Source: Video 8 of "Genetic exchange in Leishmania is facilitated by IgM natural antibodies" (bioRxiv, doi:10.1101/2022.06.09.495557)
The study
The authors ask whether components of vertebrate blood, including the antibody IgM, affect the behaviour of Leishmania parasites and genetic exchange between them, in culture and in the gut of the sand fly Lutzomyia longipalpis.

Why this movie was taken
It looks at parasites from inside the fly, to go with the culture movies. An infected sand fly took a second, uninfected blood meal containing IgM (500 µg/mL), and its midgut was dissected about 30 min later. In the methods, this meal is washed rabbit red blood cells in fetal bovine serum with added bovine IgM, given six days after infection. The caption says intact red blood cells are visible. The parasite is probably L. major, as in the paper's fly experiments, but the caption does not say. One unlabelled transmitted-light view, apparently phase contrast; no fluorescent marker. The authors may have added arrows. Scale bar 50 µm. Frame interval and playback speed are not stated. This is "Event 1" of two at this time point; no fly without IgM is shown alongside.

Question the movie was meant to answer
How do the parasites behave among the gut contents soon after a blood meal containing IgM?

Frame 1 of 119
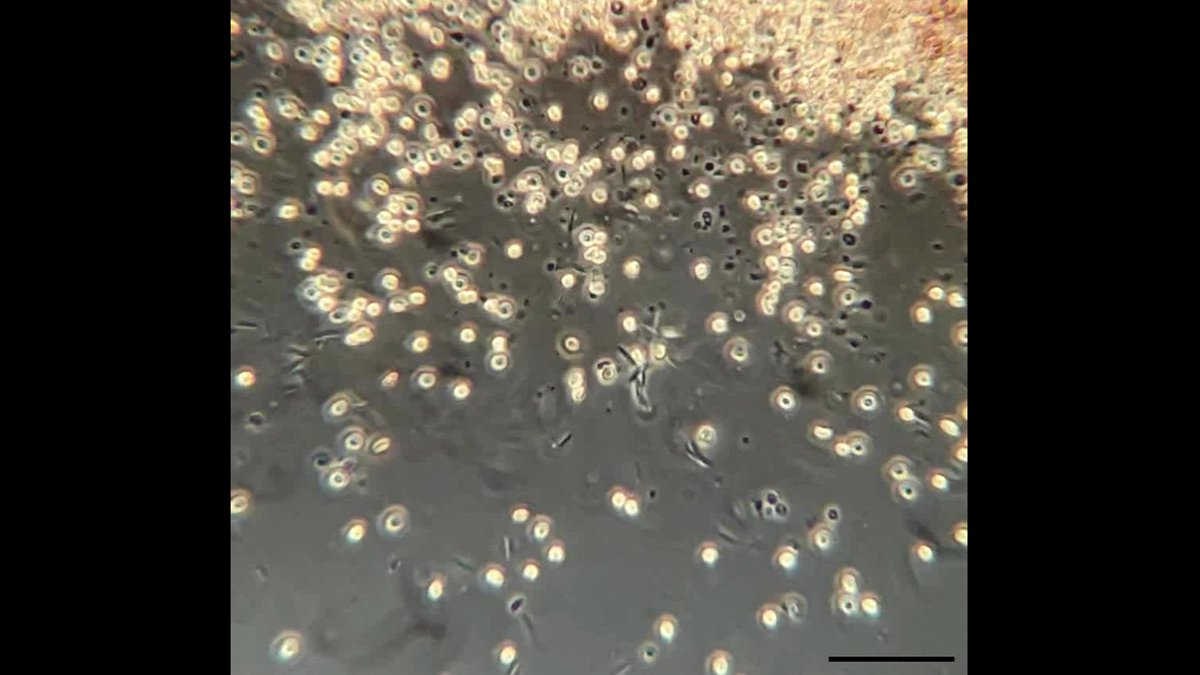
This is the spilled midgut content of a sand fly, where *Leishmania* promastigotes have just met fresh blood. By day six the parasites have normally outlived the first meal and live extracellularly as slender, flagellated cells, swimming or holding on to the gut lining with the flagellum. A second meal surrounds them with red cells, serum proteins and here added IgM, a multivalent antibody, usually a pentamer, that could cross-link parasites through repeated surface glycans. The test is whether they stay dispersed or gather, since close contact is presumably needed for genetic exchange.

Digestion has barely begun: the red cells are still intact, refractile discs about 7 µm across, packed into a dense mass on one side and thinning into open fluid. Promastigotes lie among them as thin rods roughly 10 µm or more long, many single or in twos and threes. Near the centre, several converge at different angles beside a few red cells, possibly a small cluster. The small dark round bodies could be altered blood cells, microbes or rounded parasites.

One frame cannot show who is swimming or whether these neighbours are attached. Some red cells also touch, so proximity alone does not prove IgM binding, and no IgM-free fly is shown.

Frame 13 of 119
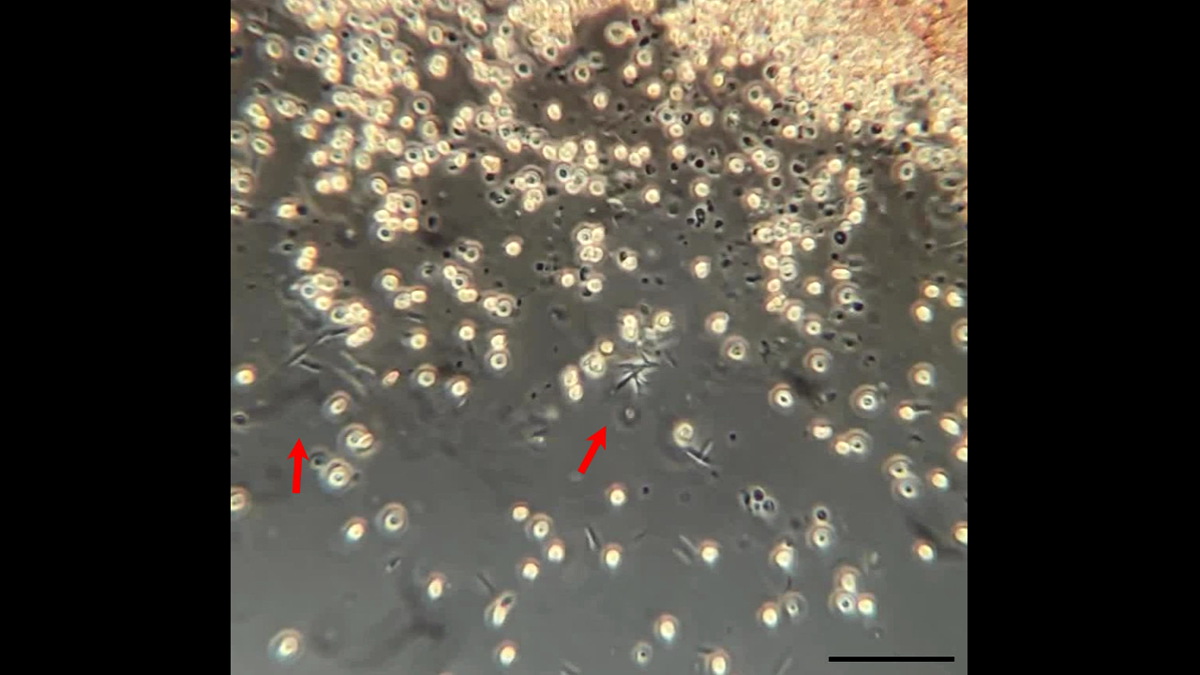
The parasites near the centre now look like a joined group rather than chance neighbours. Loosely crossed at first, they stay together while individual cells swing, and end as a tighter star with bodies radiating from a shared focus. The adjacent red cells shift around it, probably pushed or stirred by beating flagella, so the group appears alive and motile. The authors' arrows mark this group and a second one farther to the side. There, slender cells that lay loosely scattered come to lie nearly end to end, forming an angled chain that leads to a pair of red cells; some of this may be cells coming into focus.

Other promastigotes remain free: single cells and pairs turn or change position between frames, so parasites have not been generally immobilised. Two touching red cells also come apart, so contact in this fluid is not always adhesive.

IgM bridging surface glycans could hold the star together, but promastigotes in culture also form rosettes, typically joined by their flagella. Flagella are not resolved here, and part of the star's sharper outline may come from cells tilting into focus, so neither the mechanism nor recruitment of new members is established.

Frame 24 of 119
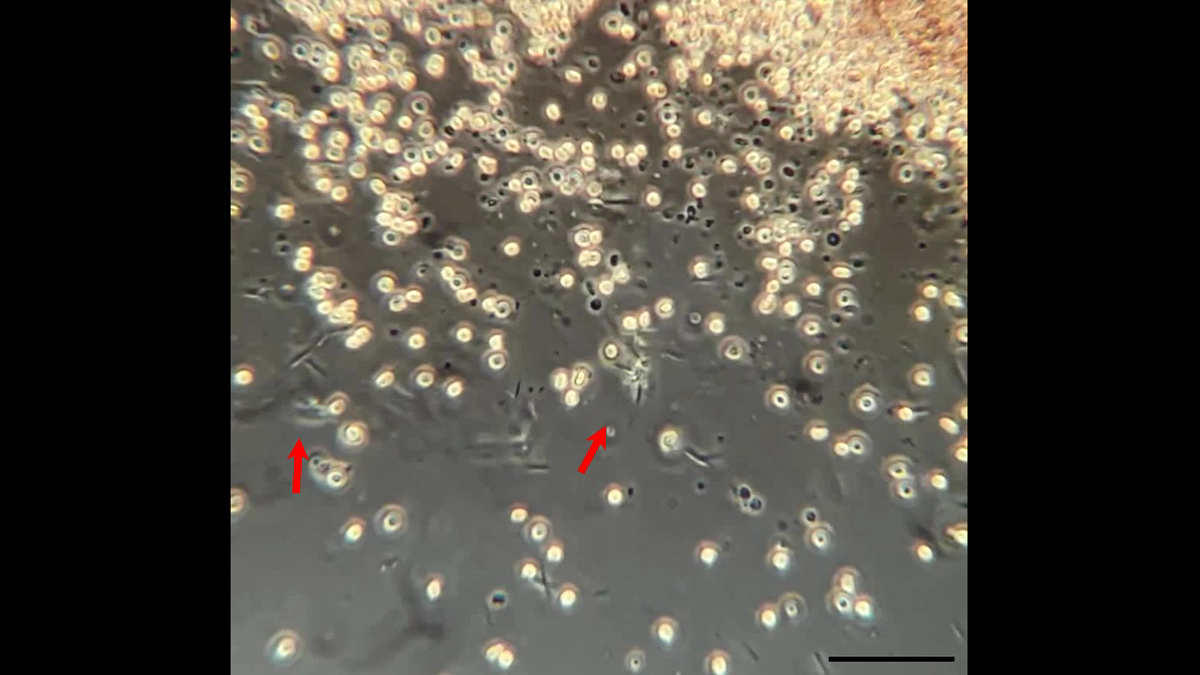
The central parasites stay joined while still beating, which strengthens the case for real attachment: the star turns and changes outline but none of its members visibly swims off. It ends more compact, with a bright, tangled core and fewer distinct arms, probably because bodies are folding inward or tilting end-on. Nearby red cells are pushed into new positions around it but remain intact and separable, so the parasites hold to one another more firmly than to the blood cells.

Between the two marked groups, several slender promastigotes now appear together as a loose, blurred gathering. They could be swimming in, drifting as a group or rising into focus, so this is not yet a second star. A pair beside a red cell near the centre also stays together throughout.

Elsewhere, single parasites change place or leave view, so gathering and free swimming coexist. That fits IgM linking only those cells that meet, but ordinary rosetting would look the same.

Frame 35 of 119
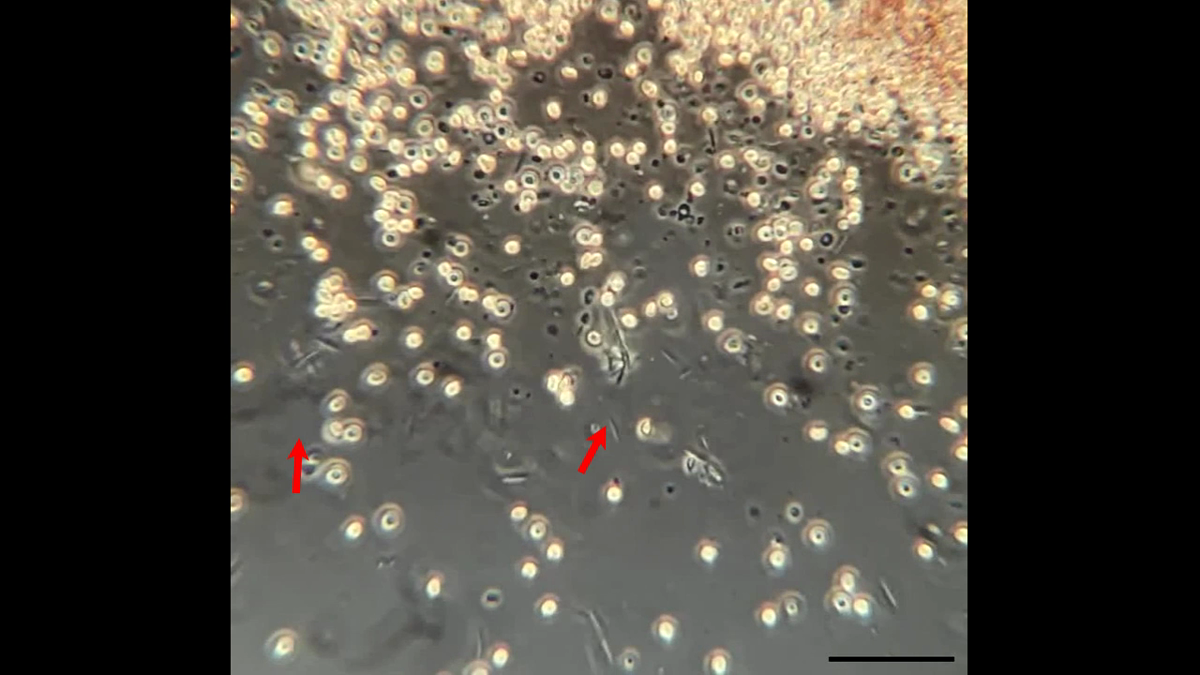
A second, smaller tangle of parasites appears to be assembling in the open fluid, the first sign here of a group being built. The slender pair I noted beside a red cell lines up end to end with a few dark round bodies. Over the interval they draw together into a compact knot of bent, bright-edged cells. Some of those bodies may therefore be promastigotes seen end-on or rounded up, although a focus change could also explain their altered look. Flagellar pulling probably closed the gap, but drift is possible.

The central cluster stays joined yet opens from a tight core into a long sheaf, with bodies lying side by side next to the red cells. Its links are evidently flexible, allowing members to swing and realign.

The loose gathering between the marked groups has not become a star: most of its cells disperse or leave focus. Meeting alone therefore does not ensure lasting attachment, and IgM's part remains untested.

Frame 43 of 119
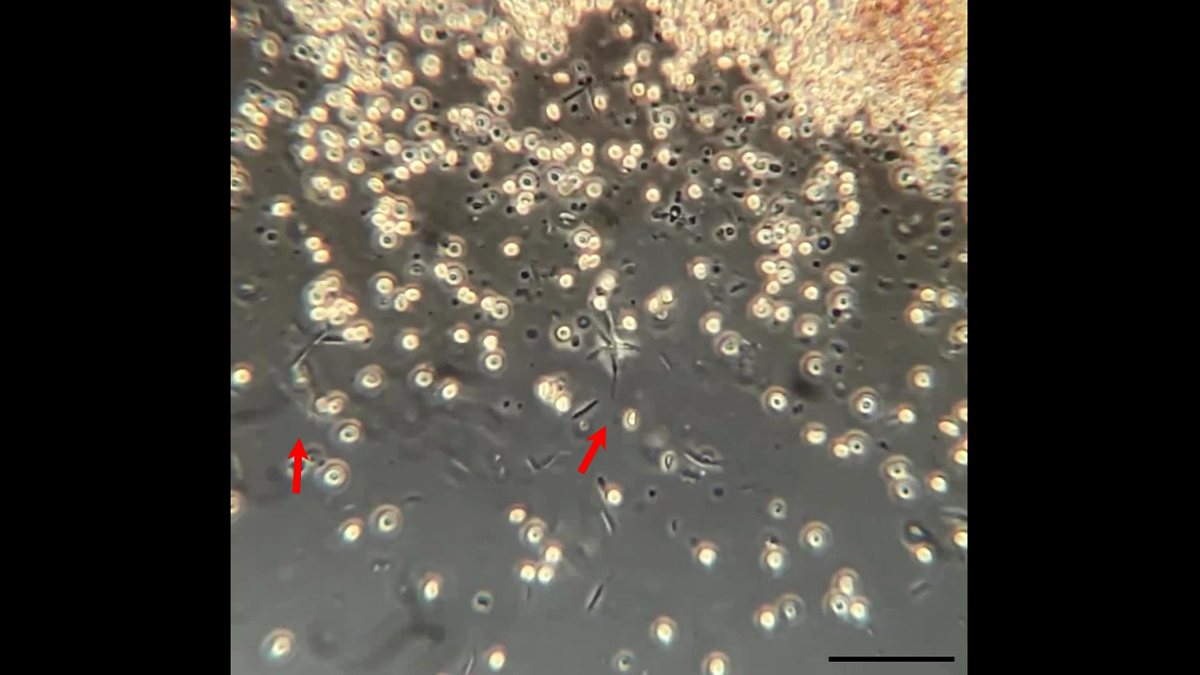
The central parasites re-form a star from the sheaf, so their attachment persists while its geometry keeps changing. Bodies that lay side by side now point outward in several directions from a bright core, as expected if beating cells pivot around flexible links. One side of the old sheaf remains as a slender line reaching from the core to a red cell, so a parasite may be touching or holding that cell. A slender promastigote appears just beside the star and then moves progressively away. It may be a member that let go or merely a passer-by, but its movement shows that closeness to the cluster does not trap every cell.

The small tangle in the open fluid loosens into a few crossed slender cells with an oval body slightly apart, but its parts stay in the same place. Any links there are loose, and simple overlap is not excluded.

The side group, blurred at the start of the interval, shows its angled chain again as focus sharpens: rods still lead to the upper red cells, and fainter bodies now extend toward the lower ones. Its rods may be joined at their ends, perhaps by flagella, but neither that nor IgM bridging can be resolved.

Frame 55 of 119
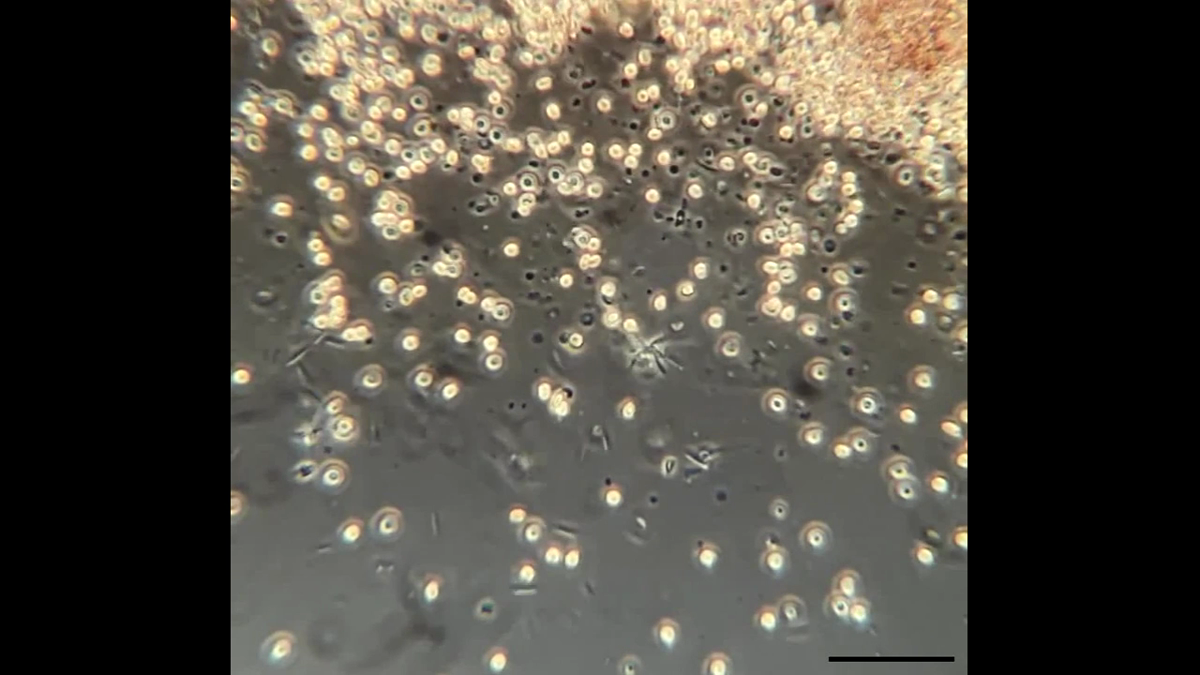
The central parasites now travel as one unit, the clearest sign so far that they are bound together. The star shifts roughly 14 µm into open fluid, mostly in the second half of the interval, while keeping a bright core and radiating bodies. One red cell close above it moves only about 1 µm, so general flow is a poor explanation; uneven beating of the members' flagella probably drags the group along. Another red cell, reached at the start by a slender line from the core, follows by about 8 µm. It may be tethered by a parasite, or carried by local stirring.

The side chain separates: a few angled rods remain by the upper red cells, while its lower part becomes a compact, bright tangle beside others. The small tangle in open fluid keeps its place as its bodies cross and reorient, which favours loose links among them.

A lone slender cell that lay beside the star comes up against its arms as the star arrives, though whether it joins cannot be told. Other promastigotes pair briefly farther off and separate, so attachment is selective. IgM bridging fits this, but so does ordinary rosetting.

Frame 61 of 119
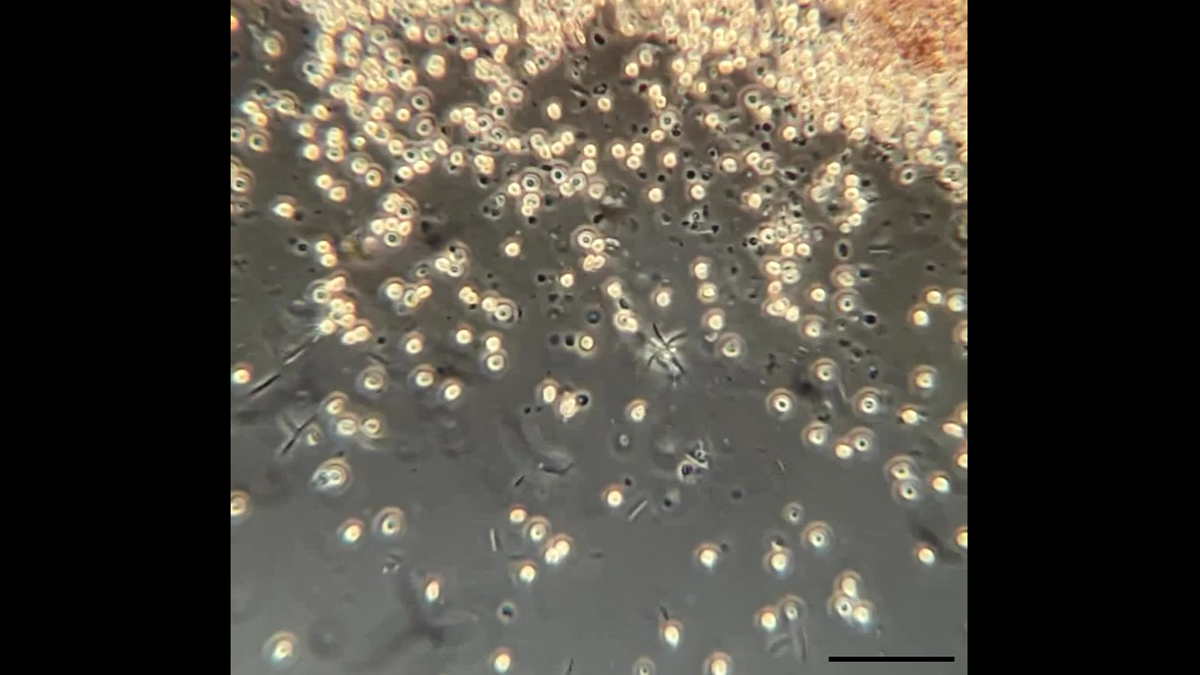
The bound parasites keep rearranging without coming apart, as expected if living cells pull against flexible links. The central star creeps perhaps another 5 µm beyond the slight drift of neighbouring red cells, and spreads from a blurred tangle into a symmetrical star with thin bodies radiating from one bright core. Some of that clarity may come from members tilting into focus.

In the side group, the rods by the red cells straighten from an angled bundle into a line of slender bodies end to end. In the last frame the outermost slips several micrometres off the end, so that contact is weak or the cell is on a longer tether. The compact tangle below opens into crossed rods, so neither group behaves as a rigid clump. In the open fluid, the crossed cells and the separate oval body draw into a tighter knot, strengthening the case for a small, changeable cluster.

Elsewhere, slender parasites still change position, including one that passes between round bodies and disappears. Red cells stay intact. Whether IgM or flagellar rosetting makes the links remains unresolved.

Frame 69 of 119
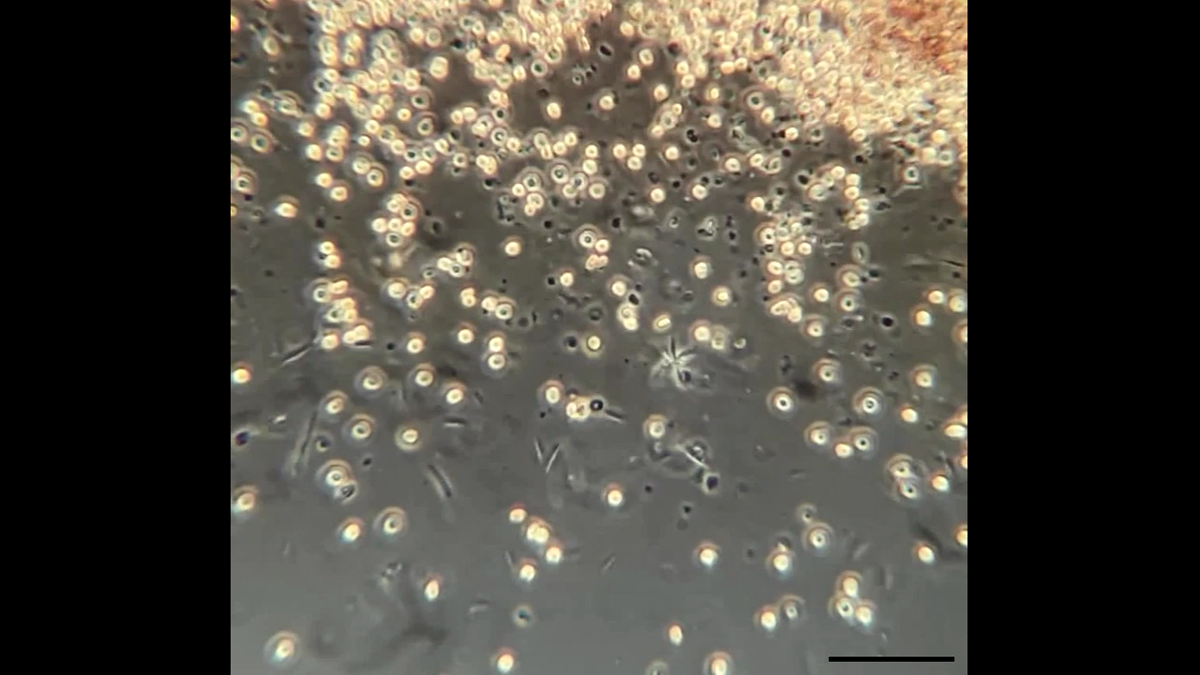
The side gathering loses only its outermost cell, while the central star holds. The rod that had just slipped off the end of the line moves away within the first frames. The inner rods stay aligned from the red cells outward through the whole interval, so their contact is the firmer one. Below them, the crossed rods swing into one long, nearly parallel line of at least two cells, so these two stay together while changing their angle.

The star keeps its radiating bodies around one core as it shifts roughly 6 µm. Red cells close to it move 6-10 µm in somewhat different directions, while a more distant one barely moves. Local flow or the star's own stirring may therefore account for much of this step.

More slender promastigotes appear in the fluid between these groups. Two lie in a V for a frame, separate, and a V appears again in the last frame. These look like brief meetings of free swimmers rather than lasting attachment. The small open-fluid tangle loosens to a rod beside round bodies, leaving its status as a cluster uncertain.

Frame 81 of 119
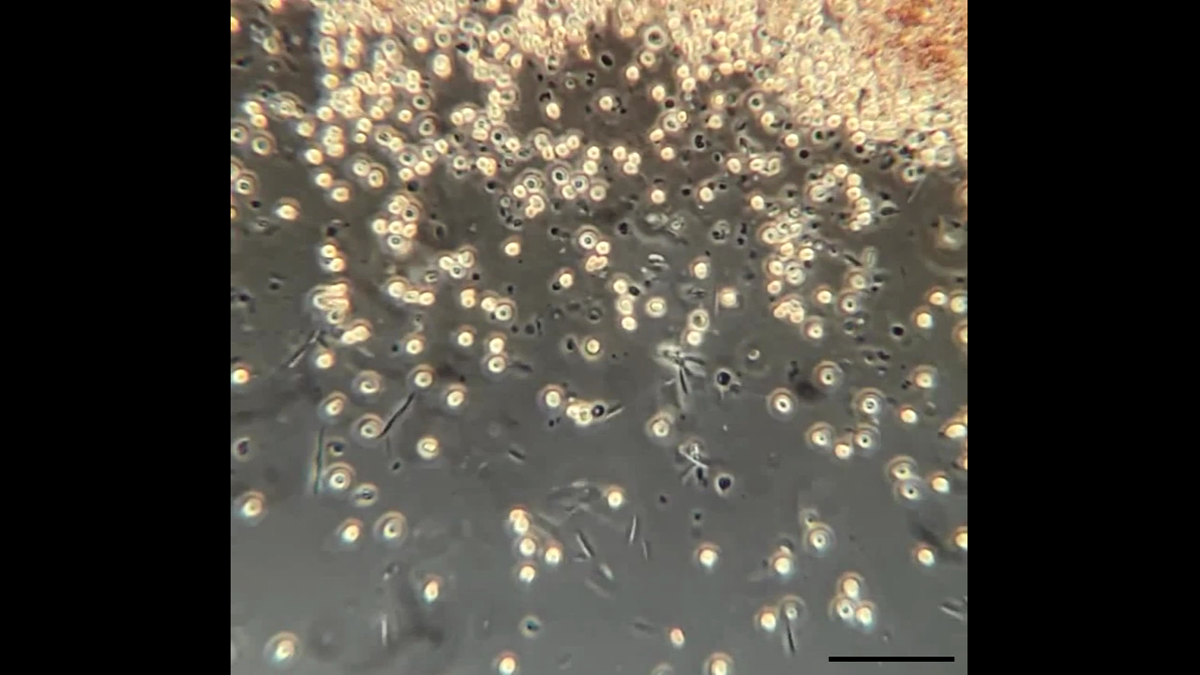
The central parasites stay bound but stop travelling: the star's core barely moves, while its arms swing from an even spread into a few thick, dark bodies slanting to one side. The change is gradual, so members are probably pivoting around the same links, though some may have tilted out of focus. A dark round body that lay against the star separates steadily, ending roughly 18 µm from the core, so not everything touching the star is held. Two red cells beside it also realign, without clearly joining it.

In the open fluid, the small tangle gathers again into crossed bodies around one point. Its repeated opening and closing favours a loosely tethered group over a chance overlap.

In the side group, the long line of at least two parasites stays together beside the lower red cells. A free promastigote meets its end and moves on without joining. Late on, two free swimmers meet end to end nearby, forming a kinked line that was not there before. The V-shaped pair comes apart at once and is lost among free promastigotes. Stable and transient contacts thus coexist, and IgM's role is still unresolved.

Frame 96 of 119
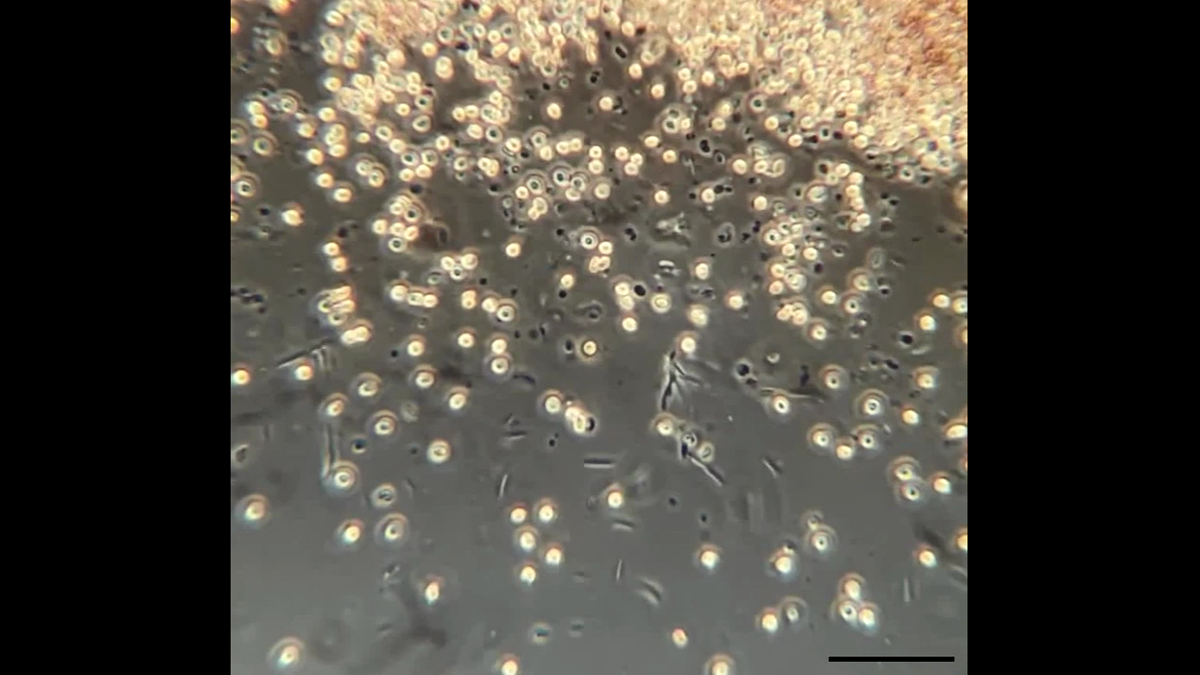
The central parasites remain joined as the group opens again: the tangled core gives way to a fan of slender bodies spreading from one point, first as a branched star and then swung to one side. The group hardly travels, so beating members are probably pivoting around flexible links, though part of the new sharpness is focus. Of the two red cells that lay together beside the star, one moves away and the other ends close against its upper arm. A free promastigote meets the tips of the arms for several frames, then moves off toward the dark round body, which drifts perhaps another 8 µm away. Touching the star is therefore not enough to be held.

The small open-fluid tangle unfolds into an extended rod beside round bodies. Late on, the separate round body moves about 15 µm toward it, suggesting pulling through a tether, or simply drift.

In the side group, the kinked pair breaks up early, so its end-to-end contact was weak. The long line beside the lower red cells stays together, its lower end forking as two bodies separate slightly. Farther out, free promastigotes scatter and reorient. Lasting attachment thus remains confined to few parasites, whether through IgM or ordinary rosetting.

